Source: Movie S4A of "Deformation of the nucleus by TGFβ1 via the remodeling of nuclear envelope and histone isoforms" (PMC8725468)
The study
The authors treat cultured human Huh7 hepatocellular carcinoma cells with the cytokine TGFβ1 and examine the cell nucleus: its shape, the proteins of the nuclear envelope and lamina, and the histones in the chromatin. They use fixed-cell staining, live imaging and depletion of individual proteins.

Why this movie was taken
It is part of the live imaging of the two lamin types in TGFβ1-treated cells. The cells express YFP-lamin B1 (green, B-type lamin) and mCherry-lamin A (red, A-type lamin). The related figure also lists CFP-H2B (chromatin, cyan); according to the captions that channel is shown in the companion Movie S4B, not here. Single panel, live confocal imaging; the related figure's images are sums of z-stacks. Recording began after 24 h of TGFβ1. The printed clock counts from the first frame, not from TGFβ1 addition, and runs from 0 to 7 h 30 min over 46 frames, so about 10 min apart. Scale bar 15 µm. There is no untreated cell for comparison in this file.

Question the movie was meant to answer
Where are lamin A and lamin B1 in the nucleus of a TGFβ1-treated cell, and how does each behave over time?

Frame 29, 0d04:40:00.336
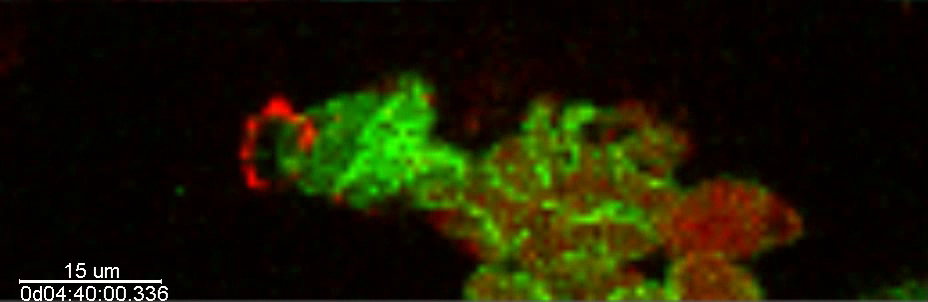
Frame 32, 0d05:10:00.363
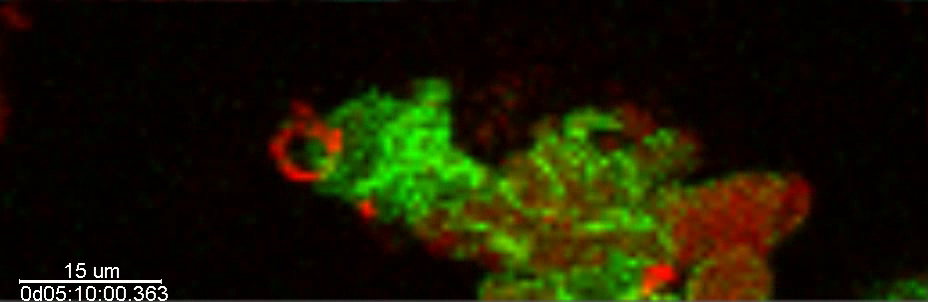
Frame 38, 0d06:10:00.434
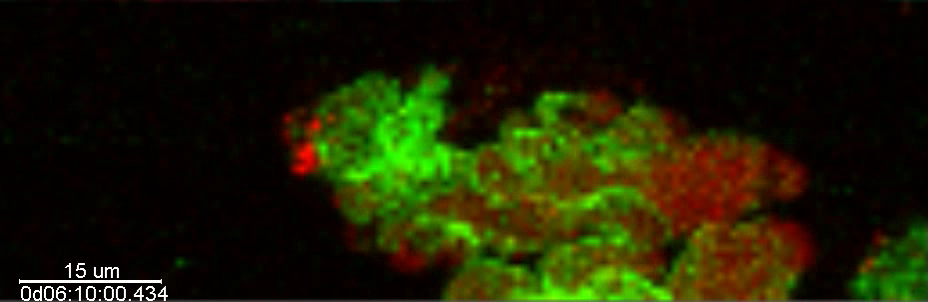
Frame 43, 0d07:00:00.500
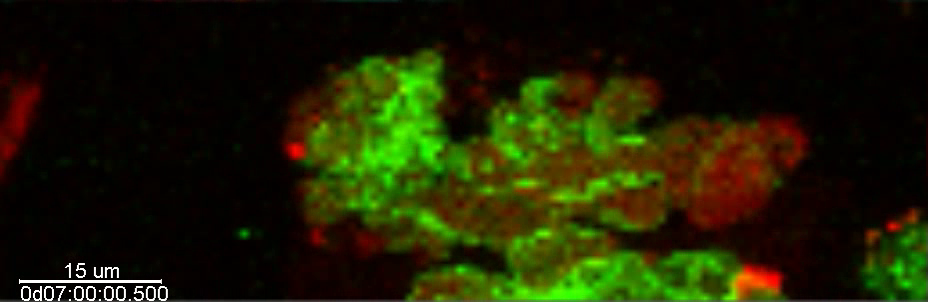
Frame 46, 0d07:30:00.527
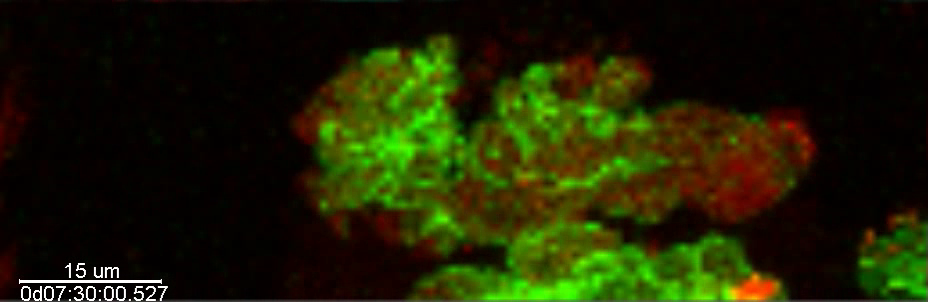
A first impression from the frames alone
Lamin B1 collects beside the lamin A shell late and remains when the lamin A focus disappears. Frames show overlapping lamin B1 and lamin A on the lobe-facing side of the ring at about 5:00-5:30, a short lamin B1 stripe next to the lamin A foci at 6:00-6:10, and a bright lamin B1 patch at that margin at 7:10-7:30 after lamin A has weakened. Inference: lamin A may be the fast first patch and lamin B1 the slower rebuilding of the lamina, a two-step repair the notes do not describe. Projection of a fold could also place both together.

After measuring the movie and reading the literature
Lamin B1 spot beside a fading rupture scar
In one lobe of one ruptured nucleus, a lamin B1 spot stays near the rupture after the lamin A shell fades, but the outermost ground the shell covered stays poor in lamin B1, so a second lamin B1 repair step is not shown, although lamin B1 did increase just inside that ground.

This concerns 1 lobe of 1 nucleus. The tests that would decide it, single z-planes and repeated shells, cannot be run, because the images are z-sums and no other recording carries lamin B1 (S4B is the same recording).

At frame 24 (3:50) the left lobe loses its nucleoplasmic lamin A and a lamin A shell forms around chromatin with little lamin B1. The shell shrinks, breaks up and is gone by frame 46 while lamin A refills the lobe. The first reader saw lamin B1 collecting beside the shell and proposed that lamin A patches first and lamin B1 rebuilds later.

The lamin B1 spot is real. A tracker follows it over frames 34-46 in 12 detections; it is one of the 4 strongest of 23 long-lived lamin B1 maxima, chromatin is not denser there, and it outlasts lamin A. My earlier link back to frame 31 joined three different spots, so its origin is not established. Late accumulation at the spot is not shown: intensity rho is 0.27, p=0.40.

Does lamin B1 fill the ground the shell covered? In the outer 1.5 µm of chromatin, no: it stays at 0.36-0.37 of the lamin B1 at other margins of the same nucleus, before and after. In the next 1.5 µm, it does increase, from 0.42 to 0.81 of that layer elsewhere, and the B1-poor area shrinks from 22.5 to 15.5 µm2. This speaks against my reading. However, all the chromatin around the scar shrinks in proportion, so the B1-poor fraction stays about 0.47, summed lamin B1 there does not rise, and the step happens at frames 37-38 rather than as lamin A fades. Contraction that brings the lamina edge closer to the tip explains this more simply than new lamin B1, but the two are not separated. Of two other scars, one shows no lamin B1 and one is ambiguous.

I read the spot as a rim or fold of surviving lamina (about 65%); that shape, any flow of lamin B1 and its cause are untested. Slow rebuilding remains at about 15%, and could also follow after the recording.

The paper calls lamin B1 relatively stationary and shows this nucleus in Fig 3E without comment on the spot; the pictures of the supplement could not be opened. Laser-rupture studies already report lamin A or C without lamin B1 at ruptures, up to 60-70 min. What is left as new is one longer TGFβ1 example.

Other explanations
1) Slow lamin B1 rebuilding after lamin A, about 15%. For: inner layer 0.42 to 0.81, smaller B1-poor area, edge advance, spot outlasting the scar, possible rise at the lower-right scar. Against: outer cap unchanged, no net lamin B1 gain, the step is at f37-38 and not as lamin A fades, right-end arc without lamin B1. Rebuilding after the recording ends is not excluded.
2) Projection of lobe over shell only, about 15%. Explains yellow overlap in f31-36 (S4B chromatin lies within the ring); less able to explain f38-46, when the spot is beside the scar and H2B is not raised, though a fold seen in projection would look the same.
3) Noise, coarse pixels or colour bleed-through, about 5%. Against: 12-detection track; right-end bright lamin A contains G of only 10-18 in 12 of 13 frames. For: low resolution (about 5 displayed px).
A contractile lamin B1 collar is a form of the best explanation and cannot be separated from it.

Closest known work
Nearest opened: PMC8909658 (passages): GFP-lamin A and C, but not GFP-lamin B1, are recruited to laser ruptures; lamin B1 comes only when farnesylation is blocked. Same: lamin A without lamin B1 at a rupture. Differs: laser wounds, fibroblasts, minutes. Left as new: one nucleus followed for about 3.5 h after a TGFβ1-associated rupture, with a persistent lamin B1 spot near the scar.
PMC9617480 (passages): lamins B1 and B2 absent from rupture sites at 60-70 min, lamin A and C present. Laser wounds, MEFs.
PMC12669966 (passages): lamin B1 lost in all ruptured blebs, lamin A/C returns with time. NLS tracking, then fixed.
PMC8928808 (title and abstract only): lamin-B dilutes at high curvature.
PMC8725468 (source): same nucleus.
6 searches found no two-step lamin A then B1 repair; that is not proof of absence.

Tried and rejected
Rejected: the f31-46 hand-linked trend (three tracks spliced); the f46 margin average (4 positions); the lower-right fixed-window rise (17 to 66), because the nucleus moves through it; frame registration (library error), replaced by alignment to the H2B edge. Margin-wide average of lamin B1 near the scar: no clear enrichment (e.g. 71.8 vs 67.4 in f43). Strip and disc versions of the outer cap agree. Lobe registration-free area and sum tests were added. Supplementary figure images could not be opened.

